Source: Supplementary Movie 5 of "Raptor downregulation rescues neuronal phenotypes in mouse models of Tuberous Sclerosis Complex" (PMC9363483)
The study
The authors use mouse models of Tuberous Sclerosis Complex, in which the Tsc1 gene is deleted from forebrain cells, and test how genetically lowering components of the two mTOR complexes affects signalling, cell size, brain structure and neuronal activity.

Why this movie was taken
People with the disease carry one mutant gene copy, so the authors also imaged neurons lacking a single copy of Tsc1. This is a primary hippocampal culture from a newborn Tsc1wt/fl;Rptorwt/wt;Emx1-Cre+ mouse (Tsc1-cHet); Emx1-Cre acts in excitatory neurons and some glia. A companion movie shows a Tsc1 wild-type culture. Neurons express the calcium indicator jRGECO1a (synapsin promoter, virus added on day 2 in vitro), shown in grey and brighter when calcium rises. Spontaneous activity was imaged on day 14; no stimulus is described. Single panel, widefield fluorescence, 10x objective. Recorded at 8.91 Hz and played at 20 frames per second (about 32 s of video); many frames in the file are duplicates, so the exact real duration is unsure. Scale bar 250 µm.

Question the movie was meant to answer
What does spontaneous calcium activity look like, in single neurons and across the network, when one copy of Tsc1 is missing?

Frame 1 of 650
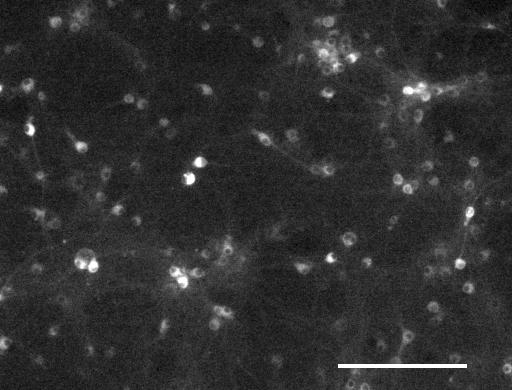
This culture of hippocampal neurons appears to be between network-wide events. Many somata are dim, and the neurites between them barely rise above background, whereas a synchronous burst would probably light most cells and the neuropil together.

By two weeks in vitro, such neurons have usually wired themselves into a recurrent network, in which glutamatergic cells excite one another and GABAergic interneurons restrain them. Spikes open voltage-gated calcium channels, and NMDA receptors add synaptic calcium entry. jRGECO1a reports the resulting rise, so a transient mostly reflects a spike or burst of spikes rather than subthreshold voltage. The synapsin promoter restricts it to neurons, leaving supporting glia unseen. Many somata appear as rings because the indicator fills the cytoplasm and is largely excluded from the nucleus. Some neurons sit alone and others in clumps, with a few processes linking them.

TSC1, with TSC2, restrains Rheb and thus mTORC1. Here Emx1-Cre removes one Tsc1 copy from excitatory neurons, while most interneurons should escape, and the recording asks whether the remaining copy supports ordinary spontaneous activity.

A few somata are very bright, but one frame cannot distinguish active cells from strong expressers or unhealthy cells with persistently high calcium. Only changes over time will.

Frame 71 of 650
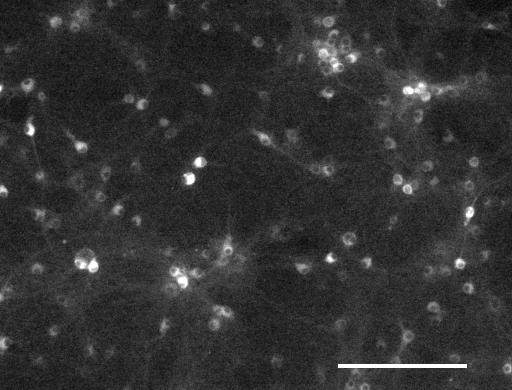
A few neurons are now firing together while the rest of the network stays quiet. In the large clump, one soma flares near frame 21, fades, then flares again near frame 59, and both times a small neuron near the lower-left corner, on the far side of the culture, flares in the same recorded frame or within one of it. A few other scattered somata rise with them, so these are small shared events rather than independent firing. Each flare probably reflects a short burst of spikes: calcium enters quickly through voltage-gated channels, then pumps and exchangers clear it as the indicator slowly releases it, so the signal outlasts the spikes.

After the second flare, neurites stay slightly raised, more on the left than on the right. By the current frame other neurons join, including two below the elongated bright group and one of a pair in the upper left. A few cells probably share excitatory input or drive one another, while inhibition or too little convergence keeps the firing from spreading; the movie cannot tell which.

The brightest somata stay almost constant, so their brightness mostly reflects indicator level or sustained calcium rather than discrete firing, although several are near saturation and could hide small rises.

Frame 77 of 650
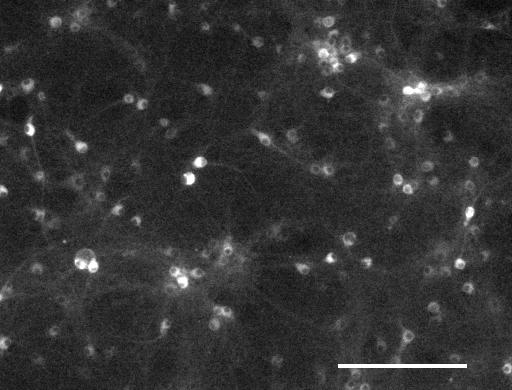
The neurons now fire together in the first network-wide burst seen here. Within about one recorded frame, neurites brighten across the whole field, exposing a mesh between clusters that was nearly invisible before. No starting point or travelling front can be resolved, so recurrent glutamatergic excitation probably recruits the culture faster than the camera samples. This weakens sparse coupling as the explanation for the earlier isolated firing.

Neurites respond more conspicuously than many somata, probably because thin processes have high surface-to-volume ratios and dendrites also receive synaptic calcium. Somata in the elongated group brighten sharply too, so, contrary to my last note, some of the brightest cells are active.

By frame 77 the mesh has largely faded, leaving a few processes visible. Firing probably stopped early through synaptic depression, potassium currents or inhibition, while calcium clearance and indicator unbinding set the slower decay. Wild-type cultures commonly burst too, so this event alone reveals no effect of losing one Tsc1 copy.

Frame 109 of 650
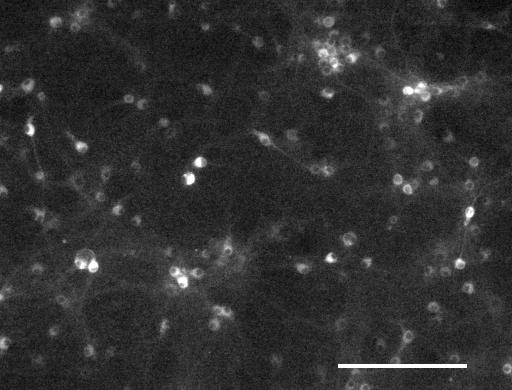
The network is recovering from its burst, and no second event has yet recruited the field. Neurites that still held calcium at frame 77, such as the curved process leaving one of the bright central pair, have sunk back into background by frame 109. Several somata dim too, most clearly one of the upper-left pair. Small processes clear calcium quickly across their large membrane area, while somata must extrude or sequester more, and slow indicator unbinding stretches both decays.

Synaptic vesicle depletion and calcium-activated potassium currents probably hold the network below the threshold for another burst, although neither is measured here.

Individual cells are not silenced. At frame 109 the small neuron near the lower-left corner flares sharply, and the soma in the large clump that fired with it before the first burst rises modestly in the same frame, as do the right-edge neuron and a few others. These distant cells again act together, probably through shared excitatory input or a direct connection, while most of the network stays at rest.

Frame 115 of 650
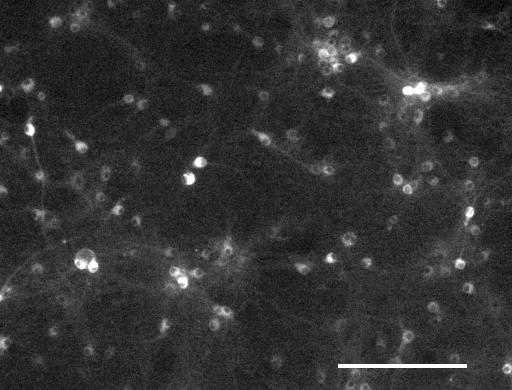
The network fires a second synchronous burst, so by frame 109 it had already recovered enough to ignite, and my suggestion that it was being held below threshold was wrong. Within two frames, the elongated group flares and neurites brighten on both sides of the culture, with no resolvable travelling front. Recurrent glutamatergic excitation probably spreads the firing, though the trigger cell is not identifiable.

Recruitment is uneven. The elongated group and its neurite bundle respond strongly, as does the large ring-shaped soma at lower left, whereas the bright central pair and many ring-shaped somata on the right change little; they may fire few spikes, or their somatic signals may be too small to detect.

By frame 115 the fine mesh is fading and that large soma has dimmed, while calcium lingers in longer processes, including the chain at left. The curved process leaving the central pair lights again, as in the first burst, suggesting that stable connections are re-engaged. Repeated bursting alone does not reveal a Tsc1 effect.

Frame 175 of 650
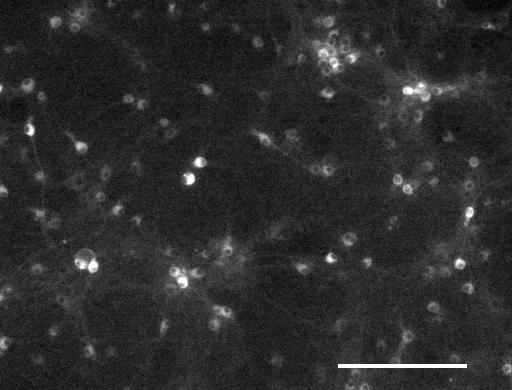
The network has gone quiet again while a few neurons keep firing, and no field-wide burst appears up to frame 175. This pause already outlasts the gap between the first two bursts, so bursting looks irregular rather than clocked. Ignition probably depends on chance convergence of excitatory input as well as on synaptic recovery.

Calcium falls at different rates across compartments. The process leaving the central pair is lost early, while the chain at left fades more gradually and the elongated group dims but stays bright, consistent with slower clearance in somata and bundled neurites plus high indicator content.

Against this decline, the small neuron near the lower-left corner and the soma in the large clump flare together twice, near frames 133 and 173, the second time with a faint process lit above the lower-left cell. A neighbouring clump soma also brightens. This is the same distant pair that fired before the first burst and at frame 109, so a small, repeatedly co-active set of neurons probably keeps firing between bursts; the flare at 133 did not recruit the field. Nothing here separates Tsc1-cHet from wild-type behaviour.

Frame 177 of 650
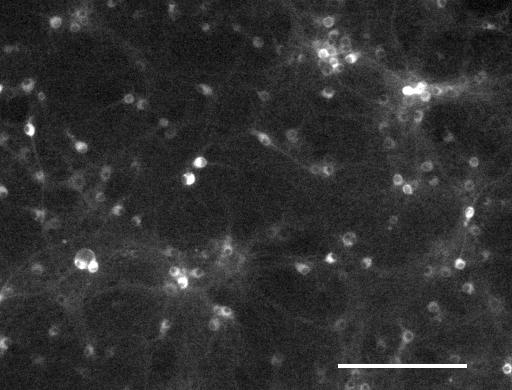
The network fires a third synchronous burst, weaker than the first two, after a longer pause than the one before the second, which supports irregular ignition. Within a frame or two the elongated group flares along with its neurite bundle, and calcium rises in faint processes as far away as the lower left, again with no resolvable front. Neurites rise only about a third as far as in the first burst, and roughly a quarter of somata respond.

Many of the same elements respond again, including the elongated group, somata of the large clump and neurites on the left. Probably a stable set of strongly connected excitatory cells carries each burst, while many ring-shaped somata again change little. The process rising from the right-edge neuron was already lit at frame 173, with the early flare.

The co-active pair fired just before this burst, as the lower-left member did before the second. The clump soma of the pair does not brighten further now, perhaps because its own spike burst was ending. The order fits a small set of cells helping to ignite the network, but whether their firing triggers it or merely reflects the same rising excitation cannot be told.

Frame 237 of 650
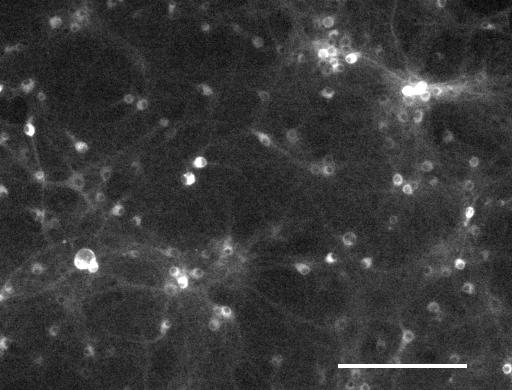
The network fires a fourth synchronous burst. The stretch before it was not silent: between about frames 191 and 203 calcium rose and fell weakly several times in the elongated group, some large-clump somata and scattered neurites, reaching about two-thirds of the neurite rise of the third burst without growing. The small lower-left neuron did not flare in that activity. It does flare with the present onset, at about frame 235, together with somata in both upper groups and on the left.

By frame 237 two somata of the elongated group have flared until they merge in the image, and calcium fills the fibres linking them to the large clump, where the soma nearest those fibres also brightens. At the same time the large soma at lower left lights strongly, along with branched processes across the left side. This probably reflects recurrent excitation spreading along long-range connections, though the sampling hides its direction.

The pauses before the third and fourth bursts are similar, so I overstated irregularity; recovery from synaptic depression or slow potassium currents may partly set the timing.

Recruitment varies between events. The left mesh is clearer than at frame 177, so a core of neurons recurs, but the participating set is less fixed than I suggested.

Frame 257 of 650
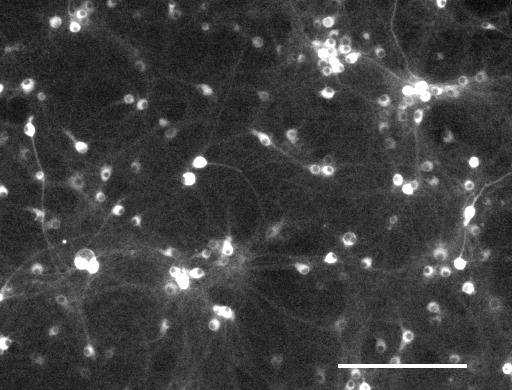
The network now ignites almost completely, in the strongest burst seen so far. Frame 237 therefore probably caught its onset, and the uneven recruitment I described there was partly timing. Within three video frames calcium floods both clusters, the mesh of neurites and most somata, including many ring-shaped cells that barely responded before. They are evidently connected and excitable, so weaker bursts probably failed to drive them strongly. The elongated group and left-hand processes were already raised at onset; they may have led, but strong indicator expression could also make them visible first.

No renewed rise follows, so firing probably stops soon after the peak, through inhibition, synaptic depression or potassium currents. The fine mesh loses most of its signal by frame 250, while many somata and thick processes, including the branched neuron near the right edge, remain bright at frame 257, consistent with larger compartments clearing their calcium load more slowly. Saturation at the peak hides its true amplitude, and nothing here isolates a Tsc1 effect.

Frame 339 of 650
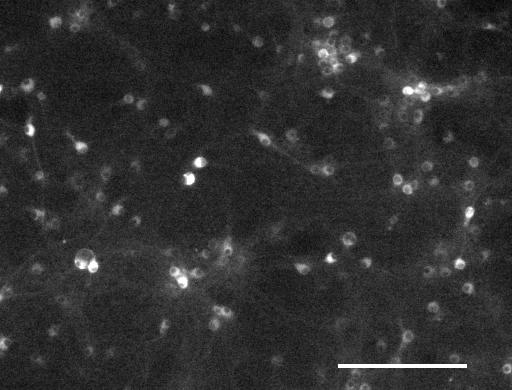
The network is resetting after its near-complete burst, and no further field-wide event is seen through frame 339. This is the longest pause so far, although a weak, brief burst could be missed. The strong burst may have depleted synaptic vesicles or engaged calcium-activated potassium currents more deeply, so the similar pauses in my earlier note are not a fixed rhythm.

Calcium clears mostly early. By frame 284 the mesh, the fibres linking the large clump to the elongated group and the process leaving the central pair have nearly vanished, and the somata then change little. Pumps and exchangers have probably brought calcium close to resting level.

As calcium falls, many filled-looking somata show their dark nuclei again. The central pair regain notches too, suggesting that they joined the burst and that saturation had hidden their response. The large clump and elongated group remain brighter than most cells, consistent with high indicator content, so persistent brightness alone does not show hyperactivity from losing one Tsc1 copy.

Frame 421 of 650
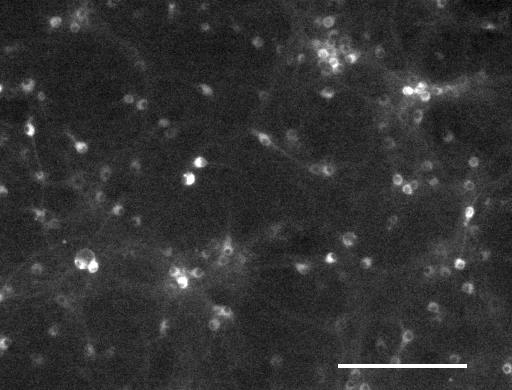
The network stays quiet for most of this stretch, extending its longest pause, with no field-wide burst. A few somata continue to dim, including a ring-shaped cell in the lower cluster and one below the elongated group, so my suggestion that calcium was near resting level by frame 339 was too general. Slow clearance, or a gradual fall in background firing, would fit.

The first neurons to fire again are the distant co-active pair: the soma in the large clump and the small neuron near the lower-left corner flare together near frame 385 and again, less strongly, near frame 419. At the second flare the right-edge neuron and a few other somata rise with them, and neurites gain only about a fiftieth of what they gained in the near-complete burst. By frame 421 this is therefore a small shared event carried by a few cells, with most somata unmoved. The pair probably shares excitatory input or is directly connected, and its firing after such a strong burst shows that these cells have regained excitability before the whole network ignites again.

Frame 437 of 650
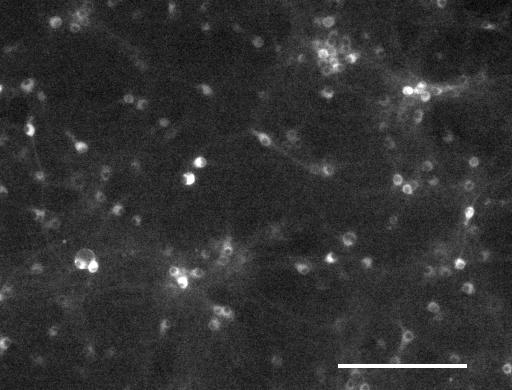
The network lets the weak shared event fade instead of building it into a full burst, so frame 421 was not the onset of a large event, but a small event near its peak or already decaying. The slight rise in neurites is gone within about ten frames, and no renewed field-wide rise is seen by frame 437.

In the large clump, one soma that was bright at frame 421 dims over the next few frames while the adjacent bright soma holds steady, and the small neuron near the lower-left corner sinks at the same time. The two rose together, so both took part in the event; they had probably fired short bursts and were clearing calcium.

Network events thus seem graded in size. Incomplete recovery from the near-complete burst, or inhibition, could have limited this one, though neither is measured. Most somata stay unchanged.

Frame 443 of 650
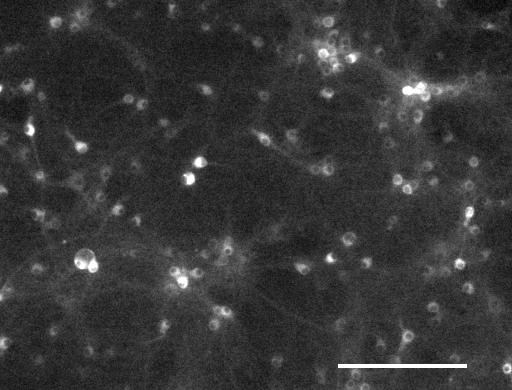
The network fires another synchronous burst, its first clear field-wide event since the near-complete one. The elongated group leads what can be seen: two of its somata flare until they merge at frame 439, when the mesh is only slightly raised. By frame 440, calcium fills the fibres toward the large clump and neurites across the whole field. As at the onset of the near-complete burst, this group may be an early-firing hub, though strong indicator expression could make its rise visible first.

The burst is intermediate in size. The process leaving the central pair lights again and faint ring-shaped cells below the elongated group emerge, but many somata change little. They probably fire few spikes, while neurites report modest calcium entry more readily.

By frame 443 the mesh is fading, while the elongated group stays bright. Since this burst follows the weak event so closely, incomplete recovery now looks a less likely limit on that event; too few neurons may simply have been recruited.

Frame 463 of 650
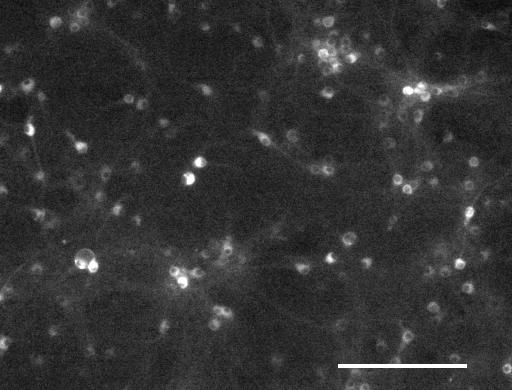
The network is recovering from its intermediate burst, with calcium falling and no second field-wide rise. The fine mesh and the processes on the left sink to background by about frame 455, and the process leaving the central pair is barely traceable. In the elongated group, one of the two flared cells dims enough for its outline to reappear while its neighbour stays bright. The smooth decay probably reflects calcium extrusion and indicator unbinding after firing has largely stopped.

No soma stands out against this decline. The clump soma and the small lower-left neuron, which fired together in several earlier pauses, stay at their resting level, and the faint processes near the right-edge neuron vary only within the noise. This burst is therefore followed by a pause in the visible firing of single cells as well as of the network, probably because synaptic depression, potassium currents or inhibition outlast the calcium signal, though none of these is measured.

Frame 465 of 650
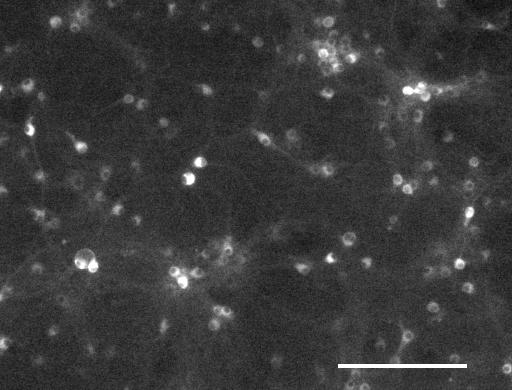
The network stays quiet; no shared event begins here. The picture does become brighter by frame 465, but equally in cell-free background, neurites and somata, which points to a change of light or camera level rather than calcium. Calcium entry would raise the neurons against their surroundings, as in every burst so far, where the elongated group and its fibres rose several times more than the emptiest areas.

With that common lift set aside, the neurites do not rise, the elongated group's somata barely change, and the clump soma and small lower-left neuron stay at rest. The pause after the intermediate burst therefore continues, which fits excitability still recovering, or simply too little coincident input to start another event.

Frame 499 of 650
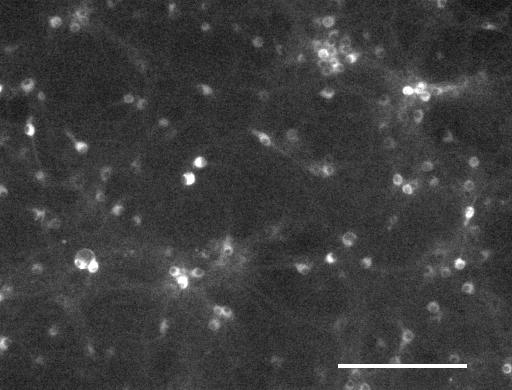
The network remains quiet through frame 499. Neurites show no rise against their surroundings, and no soma flares clearly. The raised overall level that appeared around frame 465 simply persists, as a change in light or camera level would, whereas the calcium of each earlier burst decayed away.

The two neurons that so often fire together, in the large clump and near the lower-left corner, are silent too. Since the intermediate burst the culture has therefore shown no clear transient in single cells or across the network. Slow potassium currents, synaptic depression or inhibition may be holding excitability down, but a chance lull in excitatory input would look the same. The somata's steady differences in brightness during this silence probably reflect indicator content or resting calcium rather than firing.

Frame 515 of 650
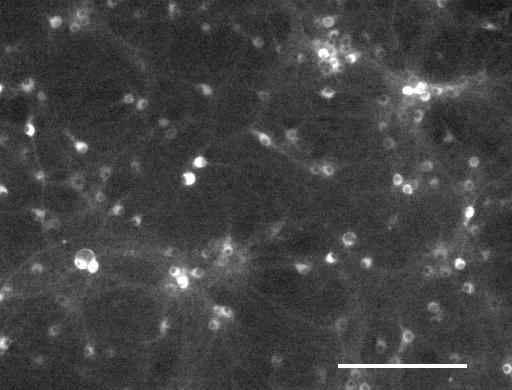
The network fires twice in quick succession, first weakly and then as a field-wide burst. The weak event begins by frame 501 with the co-active pair, now joined by others: the small neuron near the lower-left corner nearly triples its signal, and the large-clump soma, the large soma at lower left, the elongated group and scattered neurites rise with it, then partly decay. By frame 510 calcium floods the mesh across the culture, somata in both groups merge, and ring-shaped cells below the elongated group stand out. The burst itself shows no resolvable front.

The small event evidently left enough releasable glutamate and excitability for a much larger one. As before the second and third bursts, activity in a few cells precedes activity in many; residual calcium may facilitate release, the early cells may drive the rest, or the two may coincide by chance.

Recruitment differs too: the small lower-left neuron flares in the weak event but does not brighten further in the larger one.

Firing probably stops soon after frame 510, because only about a third of the fine mesh's rise remains by frame 513. By frame 515 calcium lingers in the arcing fibres at left and the neurites radiating from the lower cluster, probably thick processes or bundles.

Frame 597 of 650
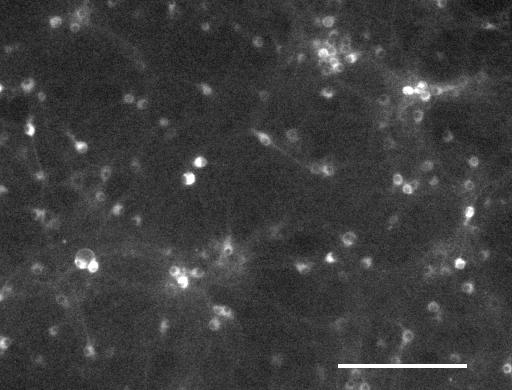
The network stays quiet after its paired events, with no new field-wide rise through frame 597.

Neurites lose calcium first: the arcing fibres at left and those radiating from the lower cluster sink toward background early. Several dim ring-shaped somata below the elongated group and near the right edge fade more gradually, as expected if pumps and exchangers are still lowering calcium after firing has largely stopped. The elongated group's brightest somata and the process joining the central spindle-shaped neuron to its neighbouring pair stay visible, which probably reflects indicator content more than continued spiking.

At frame 597 the small neuron near the lower-left corner doubles its signal in a single recorded step, with a process lit above it, while the clump soma that often fires with it stays at rest. It probably fires a burst of spikes on its own here, so the partnership is not obligatory.

This pause is shorter than the one after the near-complete burst, so quiet periods remain variable. One heterozygous culture cannot show whether losing one Tsc1 copy alters them.

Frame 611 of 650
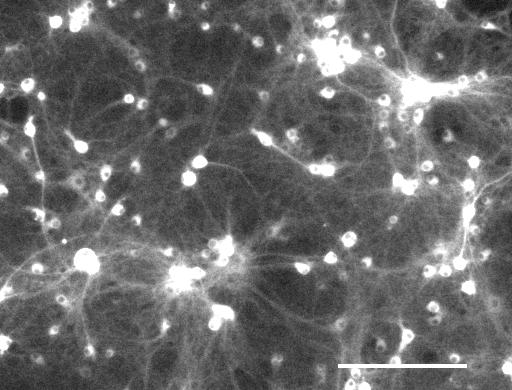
The network ignites almost completely again, in a burst comparable to the earlier near-complete one, so that event was not a one-off. It builds in steps. One recorded frame after the lower-left neuron's flare, at frame 599, two somata in the elongated group flare and merge while calcium rises only faintly in neurites elsewhere. Instead of fading, the group and the neurites keep climbing through frame 603, by which time about half of the somata have responded, and by frame 605 calcium floods both groups, the lower cluster, the mesh and most ring-shaped somata.

Few cells, then many, now precedes several bursts, so early activity probably helps prime ignition, with recurrent NMDA receptor current or facilitated release carrying excitation until enough cells fire together. The elongated group's lead is clearer here: dimmer, unsaturated somata in the group reach about a third of their peak at frame 599, when the typical soma has reached only a few percent, so strong indicator expression alone does not explain it.

Neurites shed calcium first: by frame 611 the fine mesh has lost about half its signal, leaving the branched right-edge neuron and the thick fibres of the lower cluster distinct, while many somata remain saturated. Firing has probably largely stopped, with larger compartments clearing their load more slowly.

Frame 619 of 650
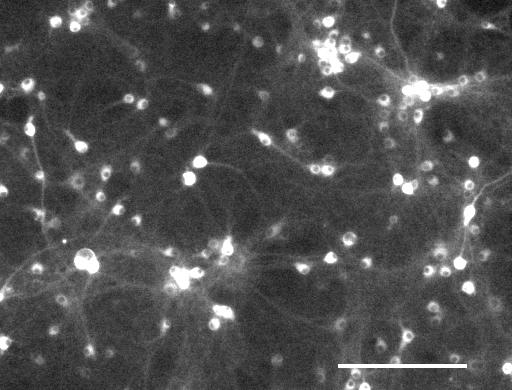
The network is shutting down cleanly after its second near-complete burst. Calcium falls throughout the culture with no renewed flare, so there is no sign of the reverberating afterdischarge that failed termination might produce. The mesh and the fibres radiating from the lower cluster lose most of their signal by frame 615, and the decline is gentler after that. This fits firing that has already stopped, with pumps, exchangers and indicator unbinding setting the decay. Inhibition, synaptic depression or potassium currents probably ended the firing, but the movie does not distinguish them.

Somata follow more slowly. The elongated group and large clump separate into individual cells, and dark nuclei reappear in the pair beside the central spindle-shaped neuron. The large lower-left soma now looks like a ring-shaped cell touching a smaller bright one, so its earlier flares may have combined two neurons.

The right-edge neuron and its ascending process stay bright, through a large calcium load, high indicator content or both.

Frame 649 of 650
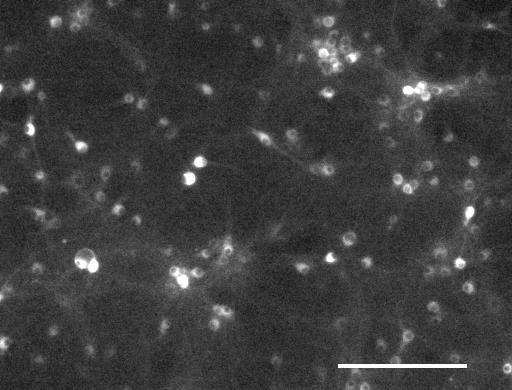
The network ends the recording quiet, still clearing calcium from its second near-complete burst, with no new shared rise in the moments sampled. Calcium falls fastest up to about frame 634 and only gently afterwards, as expected if pumps and exchangers slow as calcium nears resting level, with indicator unbinding adding a tail. The fibre rising from the elongated group and the chain at left fade almost to background, while filled somata above the right-edge neuron and in the trio to its left become rings with dark nuclei.

The right-edge neuron's ascending process vanishes while its soma stays bright, so the process owed its lingering signal mainly to calcium load, not high indicator content as I allowed earlier.

The culture thus returns to dim somata and barely visible neurites, much as it began, with no obvious lasting calcium overload. Neurons lacking one Tsc1 copy sustain local firing and bursts of graded size here, but only comparison with wild-type cultures could show whether either is altered.

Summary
This recurrent hippocampal network alternates between quiet periods, in which a few neurons fire, often together, and synchronous bursts. Probably, glutamatergic excitation recruits neurons faster than the camera samples; inhibition, synaptic depression or potassium currents then end firing, and pumps, exchangers and indicator unbinding shape the calcium decay. None of these mechanisms is measured here.

A soma in the large clump and a distant small neuron at lower left flare together first (frames 21 and 57–59, about 1 and 3 s of video). Field-wide bursts peak near frames 73, 113, 177, 241, 441, 509 and 605 (about 3.6, 5.6, 8.8, 12, 22, 25.5 and 30 s). Those at 241 and 605 recruit most visible neurons. Judged by the rise in neurites, the burst at 509 is about half as large, that at 73 about a quarter, and those at 113, 177 and 441 smaller still. Weaker shared events appear near 57–71, 191–203, 419 and 501. The overall brightening near 465 lifts cells and empty background equally, so it is not calcium. The longest pause between field-wide bursts, roughly 10 s of video, follows the first near-complete burst. After large bursts, the fine neurite mesh loses calcium well before somata. By frame 649 (32 s) the culture is again quiet. Video times are not exact real times.

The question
The movie answers the descriptive question partly. In this Tsc1-cHet culture, small sets of neurons fire between bursts (21, 133, 385), and the network produces irregular synchronous bursts of graded size, plus weak events that fade (191–203, 419). Each burst terminates, with return to quiet by 339 and 649.

The movie does not show whether losing one Tsc1 copy changes any of this: there is one culture, no wild type within the panel, and no genotype marker for individual neurons. The companion wild-type culture also produces large and small synchronous events, so graded bursting is not in itself a sign of the mutation. Uncertain real time prevents a reliable burst rate, and saturation hides peak amplitudes.

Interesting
First, the small lower-left neuron flares one or two recorded frames before four of the seven bursts (109, 173, 233–235 and 597) and shortly before a fifth (501 before 509), often with the distant clump soma. It also flares without a burst (21, 133, 385). In cortical cultures, privileged neurons that consistently fire early in bursts have been called burst leaders (PMC3704672). Confidence is moderate that the order is real, since the cell was picked out after seeing the movie, and low that it is causal. Longer recordings, and silencing or stimulating this cell, would test it.

Second, the elongated group rises early at 237, 439 and 599, and at 599 dimmer, unsaturated cells in it also lead relative to their own peaks, suggesting a hub downstream of the first cells. Confidence is low to moderate because other cells, including some at lower left, are early at 237. Faster imaging, with targeted silencing or stimulation of the group, would distinguish these.

Third, the longest pause follows the first near-complete burst, so larger bursts may impose longer recovery. Confidence is low: the recording ends too soon after the second to check. Many bursts should be correlated with subsequent intervals, using unsaturated imaging, true timestamps and evoked bursts in both genotypes.

